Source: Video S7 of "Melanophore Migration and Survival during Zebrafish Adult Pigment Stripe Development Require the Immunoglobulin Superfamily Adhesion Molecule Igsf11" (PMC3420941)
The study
The authors study seurat, a recessive zebrafish mutant whose adults have irregular melanophore spots instead of horizontal stripes. They ask which gene is affected, which cells need it, and how pigment cells and their precursors behave during the larval-to-adult transformation.

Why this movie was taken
It is the overview of a seurat mutant trunk, to be compared with a wild-type trunk filmed the same way. Larvae carrying Tg(mitfa:GFP) were decapitated at 7.0 mm standardized standard length, and the trunks were cultured ex vivo on transwell membranes. GFP (bright in this single-panel greyscale view) reports mitfa promoter activity, marking presumptive melanophore precursors and other pigment-lineage cells. Melanophores contain black pigment. Epifluorescence z-stacks (10-15 planes, 4 µm apart) were merged for each time point. The methods give 30 min intervals for 18-26 h; the file has 73 frames, so the exact interval and duration here are uncertain. No clock or scale bar is visible.

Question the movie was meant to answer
How do mitfa:GFP+ cells behave over time in a seurat mutant trunk, in number, movement and fate?

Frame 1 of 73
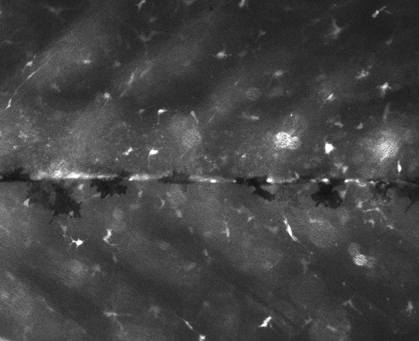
The trunk of a *seurat* larva is at the start of the larval-to-adult pigment transformation, when adult stripes are built largely from new cells. In wild-type fish, other work shows that post-embryonic precursors derived from neural crest reach the skin through the myotomes, partly along peripheral nerves. They then disperse, divide and differentiate as melanophores that settle into stripes. Mitfa is the transcription factor that commits cells to the melanophore lineage, so the GFP reporter marks presumptive precursors, though other pigment-lineage cells may also carry it.

Here the precursors lie sparse and mostly solitary over the dorsal and ventral myotomes. Many are stellate or spindle-shaped with short processes, as expected of motile cells, though one frame cannot show movement. A few long, thin ones parallel the oblique myotome pattern, perhaps following nerves or myosepta. GFP signal is concentrated along the horizontal myoseptum, where the few black melanophores also sit; these are probably early larval cells rather than new adult ones. The broad, mottled bright patches are too large and diffuse to count confidently as single precursors.

The mutant thus has mitfa-expressing cells at this stage. The movie can test whether they migrate, divide, survive and acquire melanin, but judging a deficit requires the wild-type trunk.

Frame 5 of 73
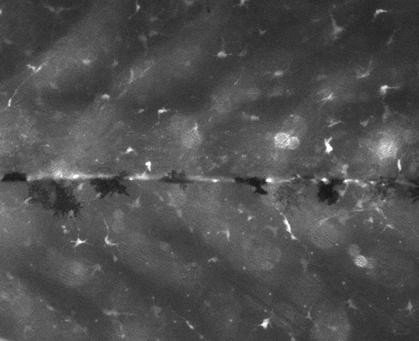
The precursors are motile, but most remodel their processes without going far. The clearest traveller is a cell just dorsal to the horizontal myoseptum: it sends a thin process ventrally, then its body follows and the process shortens, carrying it a little over one body length toward the myoseptum. This sequence fits mesenchymal crawling, in which actin-driven protrusion and adhesion are probably followed by contraction of the rear. A cue from the myoseptum is possible, but one cell cannot show it.

Elsewhere, a ventral precursor draws out a long process while its body stays near its starting place, and several dorsal cells change their branching. One bright dorsal cell rounds up, then elongates again without producing two separate cells, so I do not count a division.

The melanophores reshape their margins but stay at the myoseptum, and no precursor visibly gains melanin. *seurat* cells can therefore protrude and move; whether they do so less than wild-type cells remains open.

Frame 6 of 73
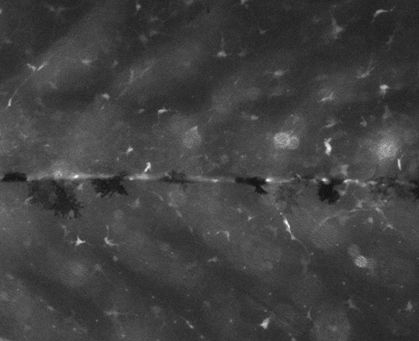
The precursors keep remodelling their protrusions with almost no net movement, as cells probing their surroundings would. The clearest change is in a dorsal cell that withdraws a process longer than its body while the body stays put and keeps short stubs. That extension probably failed to hold a stable adhesion, so the cell pulled it back instead of following it. Nearer the myoseptum, a branched neighbour draws out into a spindle, and a narrow cell gains a fine dorsal process. Another bright cell just above the myoseptum stretches from a compact form toward it. Ventrally, one precursor extends a thin side arm.

Retraction and extension in different cells over the same interval suggest that each cell regulates its own cytoskeleton, with no shared direction evident. Protrusive activity is therefore present in *seurat*, but here it rarely becomes travel. I see no division, loss or new melanin, and the melanophores hold their positions.

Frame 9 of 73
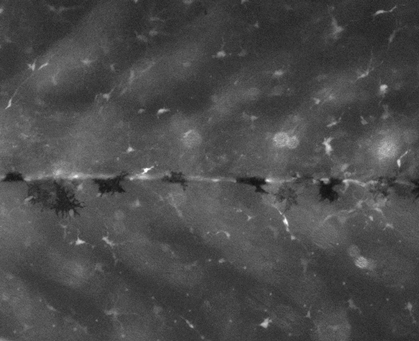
The precursors pass through repeated cycles of contraction and re-extension, and one now uses such a cycle to change its axis. The bright cell just dorsal to the horizontal myoseptum pulls into a compact body, holds that form, then flattens along the myoseptum with fine new processes. It has probably traded its old adhesions for new ones along this boundary, although contact cannot be confirmed in a merged stack. The narrow dorsal cell farther along forks at its dorsal tip, then extends a long process away from the myoseptum, so there is still no common direction.

A dorsal spindle resolves into a compact body with a fainter patch beside it. This could be a shifting cell with a trailing process, or two overlapping cells; division is not established. Ventrally, a stellate cell extends a process toward a neighbour.

Two faint melanophores look sharper, but a focal change could explain this, so I do not infer new melanin synthesis. The melanophores remain in place.

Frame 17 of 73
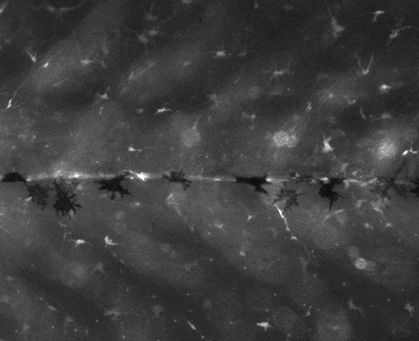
Some precursors now turn their probing into sustained crawling, so the earlier picture of remodelling with rare travel needs softening. A small spindle-shaped cell in the dorsal myotome migrates away from the horizontal myoseptum step by step, covering roughly two body lengths. A nearby cell slips ventrally along the oblique myotome pattern, trailing a thin process. Their opposing directions suggest shared structural guidance, perhaps by nerve or myoseptum, rather than one attractant.

Closer to the myoseptum, a bright cell lengthens its dorsal process, shifts its body into it and branches at the new front, consistent with protrusion, adhesion and rear contraction. The cell that flattened earlier now lies along the myoseptum. Most others only reshape.

A melanophore below that advancing cell sends a dark process dorsally across the myoseptum, and two overlapping melanophores show a clearer gap. Melanosome movement could contribute, since only pigment outlines these cells. I see no clear division, death or new pigmentation.

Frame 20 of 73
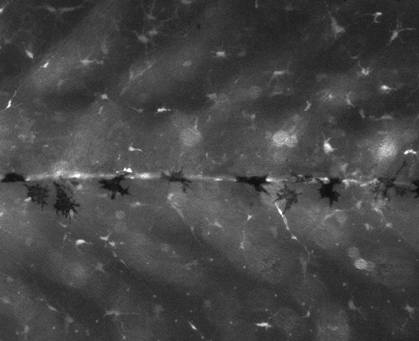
A ventral precursor constricts and might be dividing, although simple remodelling explains it equally well. Its compact, crescent-shaped body stretches, then resolves into two smaller bodies that lie against each other and each bear processes. I see no mitotic rounding, and the combined GFP signal barely changes, as expected either of two daughters or of one dumbbell-shaped cell; only lasting separation would establish division.

The bright cell on the horizontal myoseptum proves not to have settled there. It narrows, its body slides along a dorsal process, and it contracts into a lobed cluster just dorsal to the boundary, probably by releasing its rear adhesions. Small bright specks nearby could be retracting process tips or early fragmentation, so its survival needs watching.

Two dorsal precursors withdraw forked processes without travelling, while a ventral one extends a process toward another mitfa:GFP+ cell, so protrusion remains uncoordinated. The melanophores hold position, and no precursor visibly melanizes.

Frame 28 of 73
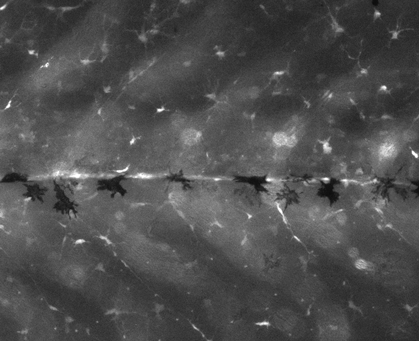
Pigment is becoming visible away from the myoseptal melanophores, perhaps the first sign of differentiation. A faint stellate cell in the ventral myotome, barely detectable before, darkens gradually, and similar faint pigment gathers just ventral to a myoseptal melanophore. Sustained darkening suits melanin synthesis, though melanosome dispersal or a focal change remains possible, and no GFP+ precursor can be traced into either.

At the myoseptum, the lobed cell sends a process dorsally until it meets or overlaps a neighbour. The thin link then breaks; the lobed cell spreads into a crescent along the boundary while its neighbour shifts dorsally by about a body length. This resembles contact-dependent repulsion, which could space precursors, but one encounter cannot prove it. Its recovery argues against fragmentation.

The ventral pair of adjoining bodies draws back together into a single elongated profile with arms at both ends. What looked like a possible division was therefore probably one cell that constricted and then filled its waist again. Elsewhere, precursors extend long processes, with little travel.

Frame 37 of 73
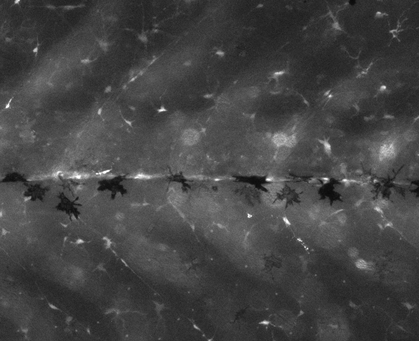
Some precursors now appear to be dying, probably by apoptosis. In the ventral myotome, the distal of two bodies strung along an oblique process breaks into a row of bright beads, while the proximal one blebs and shortens but stays whole. Nearby, a stellate precursor loses its processes and shrinks to a compact, lobed body. In the dorsal myotome, a bright cell breaks into specks that then disappear within one interval. Fragmentation followed by clearance suits apoptosis better than migratory retraction, although no death marker confirms it.

The crescent-shaped cell at the myoseptum behaves differently. It flattens and slides along the boundary by about a body length; only its leading tip looks beaded while the body stays continuous, so it is crawling.

Other cells continue toward differentiation. The faint ventral melanophore darkens, and more faint stellate pigment appears elsewhere in the ventral myotome, making focus alone a less likely explanation; melanin synthesis is probable, though origin from GFP+ precursors remains untraced. Thus *seurat* can apparently make melanophores while losing precursors. One myoseptal melanophore also shifts its pigment ventrally, leaving a thin dorsal strand.

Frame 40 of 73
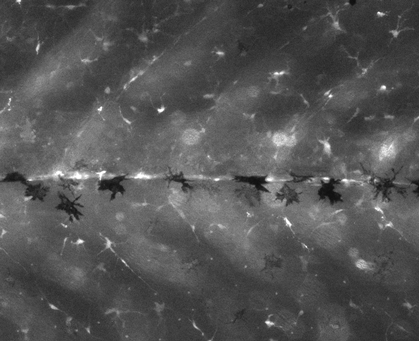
The myoseptal precursor turns its slide into a branch across the boundary: it draws in its beaded leading tip, shortens to a compact rod, then sends a short branch ventrally across the myoseptum toward a melanophore. Renewed protrusion needs a working cytoskeleton, so beading of a thin process does not by itself mean death.

The ventral beaded cell looks different, because its body has come apart. Its beads dwindle to a few specks, one of them lying where the distal body had been. A thin process from the proximal body then runs along the same oblique path and reaches that spot. The proximal cell has probably grown into vacated space beside the remaining debris, though one cell whose process beaded and recovered is not excluded. The nearby cluster of round specks loosens and dims without regaining processes, so apoptosis is likely there. At the edge of the dorsal myotome, a spindle-shaped precursor becomes a beaded strand; its fate is open.

Faint stellate pigment also darkens dorsally, so probable melanophore differentiation is not confined to the ventral myotome.

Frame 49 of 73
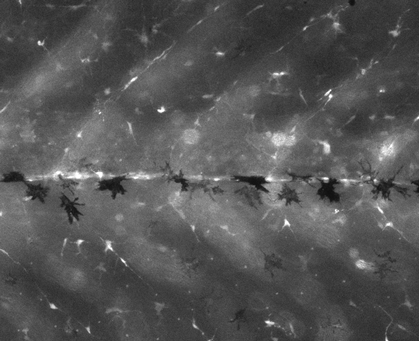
Precursors fill in along the oblique dorsal tracts while differentiation and loss continue around them. On two tracts, GFP-bearing segments grow from about 35-40% of the line to nearly 60%. In wild type, mitfa:GFP+ cells move along nerves and emerge along vertical myosepta (PMC3098192), so such guidance is plausible here; some superficial stellate cells fade as the rows sharpen, so a slow focal shift may contribute. One cell nearer the myoseptum creeps ventrally about a body length.

Faint pigment just ventral to the myoseptum resolves into a branched melanophore, and several stellate ones in the ventral myotome darken where they lie. This supports melanin synthesis, though GFP+ origin is untraced; the faint dorsal pigment scarcely changes.

The ventral cluster of specks disappears, as does another small precursor just ventral to a myoseptal melanophore. On the ventral oblique process, the proximal cell withdraws to a compact triangle with short arms, but the isolated distal spot stays put and then vanishes. It was therefore probably debris of a dead distal cell. Dorsally, one bright cell breaks into beads and vanishes, and a rounded one becomes lobed and dims to fragments; both are probably dying.

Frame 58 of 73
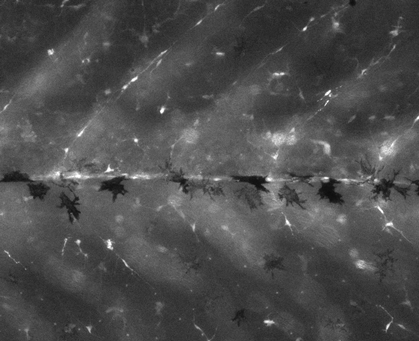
Precursor loss becomes frequent while the new melanophores keep darkening, and the *seurat* trunk shows no sign of gathering cells into a stripe. In the ventral myotome, a cell strung along an oblique process becomes lobed, breaks into bright pieces and is gone one interval later. A compact body just ventral to the myoseptum and a beaded one on a dorsal tract vanish just as abruptly. Apoptosis with rapid clearance fits all three. A ventral stellate cell becomes lobed, but its fate is open.

On another dorsal tract, two bright bodies already lie side by side; one breaks into a row of pieces while the other stays intact, so this is probable fragmentation, not division.

At the myoseptum, a bright precursor pushes a process ventrally, withdraws it, flattens along the boundary, then lifts its body just dorsal to it, as if repeatedly testing and releasing adhesions. Farther dorsally, a spindle-shaped cell draws its body ventrally, then rounds and sends out finer arms.

The ventral melanophores keep their places, but several grow darker relative to nearby tissue, while established melanophores do not change. Melanin synthesis therefore probably continues.

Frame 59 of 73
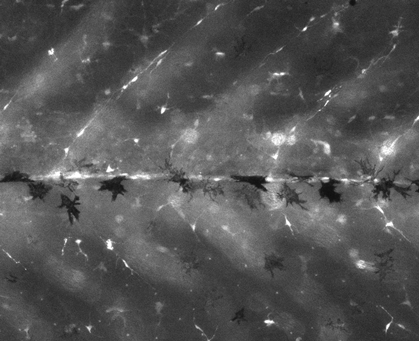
The precursors redirect their probing without relocating, showing how quickly *seurat* cells can build and dismantle protrusions. Just ventral to the horizontal myoseptum, a spindle-shaped precursor adds a thin dorsal process longer than its body, becoming Y-shaped while its body and older processes stay put. Dorsal to the myoseptum, a small precursor shows a clearer process along the body axis as its ventral one fades. Actin and microtubule remodelling probably drives this: each cell tests a new direction, but no new adhesion yet pulls the body along.

The lobed ventral cell remains whole and bright with short projections, so death is not supported yet. Beside the branched precursor near it, an arm-shaped body is beaded at its ventral end, which could be early fragmentation or a retracting process. On the oblique dorsal tract, the intact body and its fragmented neighbour both persist.

Several faint melanophores, dorsal and ventral, look sharper at once, but a shift in focus could explain this, so I infer no new melanin from this step. Established melanophores adjust their branches without moving.

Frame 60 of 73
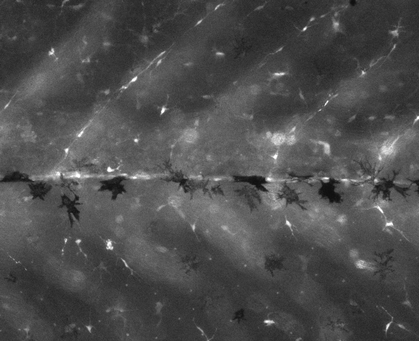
A dorsal precursor is lost within a single interval. On an oblique tract, the brighter of two side-by-side bodies, intact one interval ago, disappears with the specks around it. About four fifths of the GFP signal there is gone, and the pieces of its neighbour do not brighten. Rapid death and clearance is the likeliest cause, though a cell slipping out of the imaged planes is possible.

Ventrally, a thin precursor strung along an oblique path loses its bright end, leaving a beaded thread. The arm-shaped body beside the branched precursor resolves into a round head trailing separate beads, making fragmentation more likely than retraction. The lobed cell looks more granular, with rounded blebs along its edge, but stays bright and cohesive.

Surviving cells still probe without travelling. The bright cell just dorsal to the horizontal myoseptum sends out a curved process, longer than its body, that ends in a beaded, forked tip. The Y-shaped precursor has already shortened its new dorsal arm, and the small dorsal cell has rounded up with only fine stubs. Both trials were brief, perhaps because adhesion did not stabilize them. I see no clear division or new melanin.

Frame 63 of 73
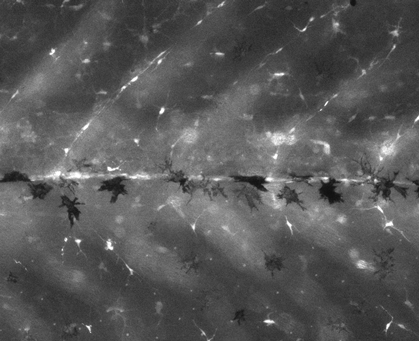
Some precursors now turn probing into short crawls along the oblique tracts. Two spindle-shaped dorsal cells slide dorsally along separate tracts by about a body length or less, while a ventral one shifts its bright end ventrally along its own process and broadens it into a branched tip. All three move away from the horizontal myoseptum, but earlier cells also moved toward it, so the tracts, perhaps nerves or myosepta, probably guide the axis of movement more than its direction.

Other precursors repolarize in place. A dorsal cell withdraws its forked dorsal arms, rounds up and sends a thin process ventrally; a ventral cell grows a curved dorsal arm. The bright myoseptal cell shortens its beaded fork as its body spreads into a crescent along the boundary, then thickens again, so it does not follow that extension far.

The lobed ventral cell stays granular but intact, leaving apoptosis unproven. Near it, the round head and its chain of separate beads persist without rejoining, as fragments of a dying cell would. The melanophores hold their positions, and a second faint stellate melanophore is becoming discernible in the dorsal myotome, so differentiation probably continues there. I see no clear division.

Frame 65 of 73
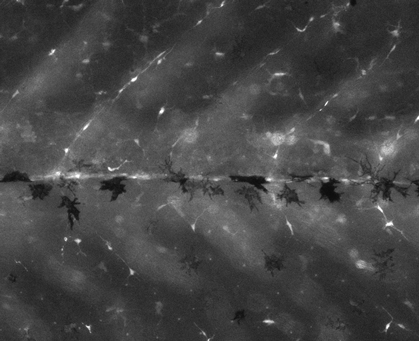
The lobed ventral precursor abruptly loses its bulk, probably because it has died and most of it has been cleared. Its bright, granular mass collapses within one interval to a small body with a detached speck beside it, and about 60% of the GFP signal there disappears. Blebs drawn back into the cell would have kept that signal. The small body lies on the oblique process the cell already had and does not move in the next frame; it may be a remnant, or a neighbour that the bright mass had hidden. No death marker settles this. The cell farther along the same process is unaffected: it gathers into a compact body with short arms.

Elsewhere, protrusion continues without travel. The bright myoseptal cell thins to a hook as its beaded extension becomes a thicker, continuous arm, perhaps as cytoplasm flows into it. A small precursor farther dorsal grows a long process ventrally toward the myoseptum, and a spindle-shaped cell just ventral to the myoseptum lengthens its dorsal process toward it. The melanophores hold position, and I see no clear division or new melanin.

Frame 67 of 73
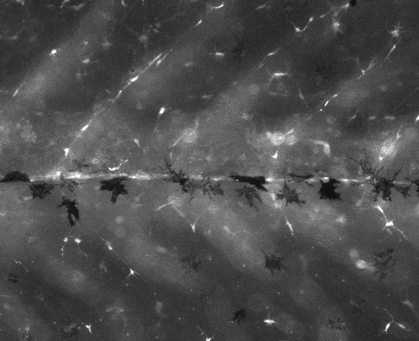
Another apparent precursor loss ends in clearance. Beside an oblique dorsal tract, a small mitfa:GFP+ cell, already reduced to uneven specks, condenses into two compact bright bodies, which then vanish in the next frame. Apoptosis followed by engulfment of the fragments fits this best, although without a death marker, a cell slipping out of the imaged planes is possible.

Surviving precursors mostly repolarize in place. A dorsal cell withdraws its short dorsal arm while its ventral process becomes a clearer, longer thread, and a small cell nearer the myoseptum shortens its recent ventral process and shows a faint lateral arm. On another dorsal tract, a compact body redraws its short arms while staying put, which is remodelling, not recovery from fragmentation. The hooked myoseptal cell keeps its arm but does not advance along it.

The small body left by the lobed ventral cell stays where it was, and the round head with its chain of beads near it is still in pieces. The melanophores keep their places, and I see no clear division or new melanin.

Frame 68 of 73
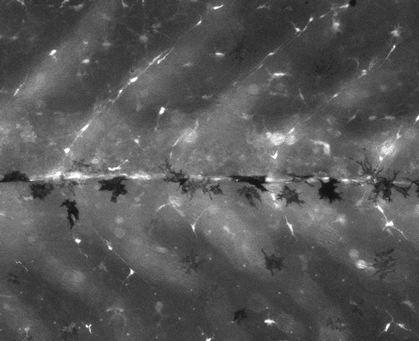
A ventral precursor that had already broken into pieces is cleared within a single interval. Of the two bright mitfa:GFP+ bodies linked by a thin arch, the round head trailing a chain of separate beads disappears, along with its beads and most of the bridge. Its partner keeps its body, its ventral process and the same GFP signal. If one cell had withdrawn an arm, the partner should have gained signal, so death followed by rapid clearance is more likely. No death marker confirms it, and nothing shows which cell cleared the debris, though macrophages are plausible.

On an oblique dorsal tract, two bright pieces of the cell that had broken up there also vanish, leaving a small body and a thin thread. Signal farther along the tract stays within its earlier range, so clearance of fragments fits better than cytoplasm shifting along the thread.

Elsewhere, a ventral precursor lengthens a ventral process, and a dorsal one pulls its branched arms into a compact form. The hooked myoseptal cell and the melanophores stay put, with no clear division or new melanin.

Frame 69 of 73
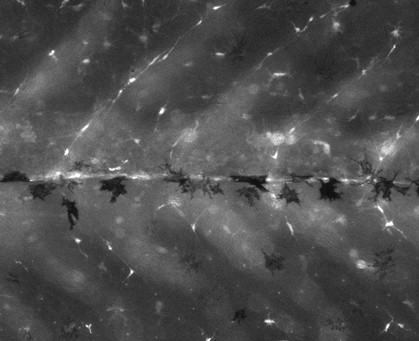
The precursors keep remodelling their processes with almost no net travel, and I see no further loss. The clearest change is far dorsally, where a compact mitfa:GFP+ cell becomes lobed with short arms while staying in place, probably through renewed actin-driven protrusion. Such lobing has led to both recovery and loss here, so it does not indicate the cell's fate. On the oblique dorsal tract closest to it, the cells remain strung in line and shift by less than a body length, while the cell at the tract's ventral end lengthens slightly and keeps fine stubs. This fits adhesion to a shared track, perhaps a nerve or myoseptum, without sustained crawling.

The small cell nearer the myoseptum shows a clearer lateral arm as its ventral process fades, and a ventral spindle shortens its dorsal process, another brief trial. The hooked myoseptal cell holds its arm without advancing. The melanophores stay put; I see no clear division or new melanin, and no gathering toward a stripe.

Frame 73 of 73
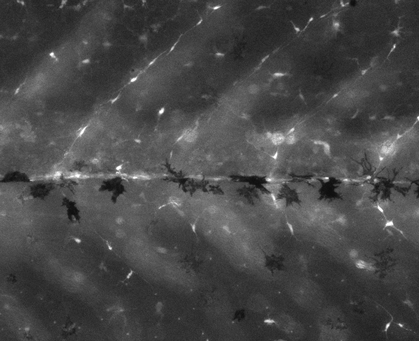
The precursors end the movie still probing and still being lost, with no gathering toward a stripe. The hooked myoseptal cell draws its crescent-shaped body into a compact wedge, then sends short branches ventrally across the boundary toward a melanophore, apparently repeating its earlier probing there. Contact cannot be confirmed.

Just dorsal to it, the mitfa:GFP+ cell at the ventral end of an oblique tract breaks into pieces that dim until little more than a thread remains, while its neighbour up the tract keeps its place. Apoptosis is plausible, but the movie ends too soon to tell. Farther up this tract, one cell slides ventrally and another dorsally, each by about a body length, so the tract still guides movement both ways.

Deep in the ventral myotome, a Y-shaped precursor whose body is already divided into rounded, granular pieces disappears within one interval. Fragmentation before such sudden clearance suits apoptosis, though no death marker confirms it. The melanophores stay put, though one just ventral to the myoseptum shortens its ventral tip. Overall, *seurat* precursors can move, and probable melanophores appear, but cell loss goes on to the last frames.

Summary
In *seurat*, mitfa:GFP+ precursors are motile cells that repeatedly extend, test and withdraw processes, probably through actin remodelling and changing adhesion. They start scattered, mostly as solitary stellate or spindle-shaped cells (frame 1). A few crawl one to three body lengths by frame 17, but most reshape in place. From about frame 28, faint pigment appears away from the myoseptum, mostly ventrally, and several branched melanophores keep darkening well past frame 49, making melanin synthesis and differentiation probable. Two faint dorsal melanophores appear near frames 40 and 60. From about frame 36, and often after frame 40, precursors break into round pieces and vanish within one interval, probably by apoptosis and clearance. By frames 49-73, many of the brightest dorsal precursors lie in rows along oblique tracts, where some slide short distances either way. Established melanophores mostly hold position, though one shifts its pigment ventrally, and no stripe forms. Frame numbers are given because 30 min intervals would make 73 frames about 36 h, longer than the stated 18-26 h.

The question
The movie answers it in part. Fate is clearest. Precursor loss is frequent: an automatic search for bright bodies that vanish within one interval finds 13 sites, all after frame 40, and fragmentation comes first in many (41-47, 56, 67, 71). The same search in the wild-type movie gives five candidates, of which three are cells that moved and two are real losses; a slower wild-type fragmentation escaped it. One trunk of each kind cannot give a rate, but the excess fits poor survival in *seurat*. Probable new melanophores also appear (28-73), but no GFP+ cell can be followed into one. Movement is constant but short-ranged (5, 17, 63). The wild-type detail movie follows one cell across many body lengths, unlike any *seurat* cell I could follow, yet simple automatic tracking gave similar typical displacements, so reduced motility needs careful cell-by-cell tracking. Number is unresolved: scattered cells are lost while the tracts fill, and a slow focal shift could affect both. No division was confirmed; the clearest candidate (19-20) drew back into one cell.

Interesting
1. Precursors fill in along repeated oblique dorsal tracts (frames 40-73). Wild-type precursors travel along nerves and vertical myosepta (PMC3098192), which may guide or retain them here. I am confident of the alignment, but not of the substrate or of how the cells got there. Labelling axons and myosepta, cutting nerves, and tracking photoconverted precursors would test this.

2. Beading has two outcomes. A thin process or leading tip can bead and become continuous again, as at the myoseptum (37-40, 60-65). A body that breaks into separate round pieces usually vanishes (41-45, 58-68, 68-72). Process beading may reflect weak adhesion and body fragmentation apoptosis, but the mechanism is a guess. A membrane reporter with a live caspase sensor or Annexin V, plus labelled macrophages, would separate them.

3. Faint melanophores darken where they lie, mostly ventrally, without an obvious bright GFP+ predecessor (frames 28-73). They may come from weakly labelled precursors, or melanin may mask GFP. Darkening is well supported but origin is unknown. Clonal labelling, or blocking melanin synthesis while imaging GFP, would test this.

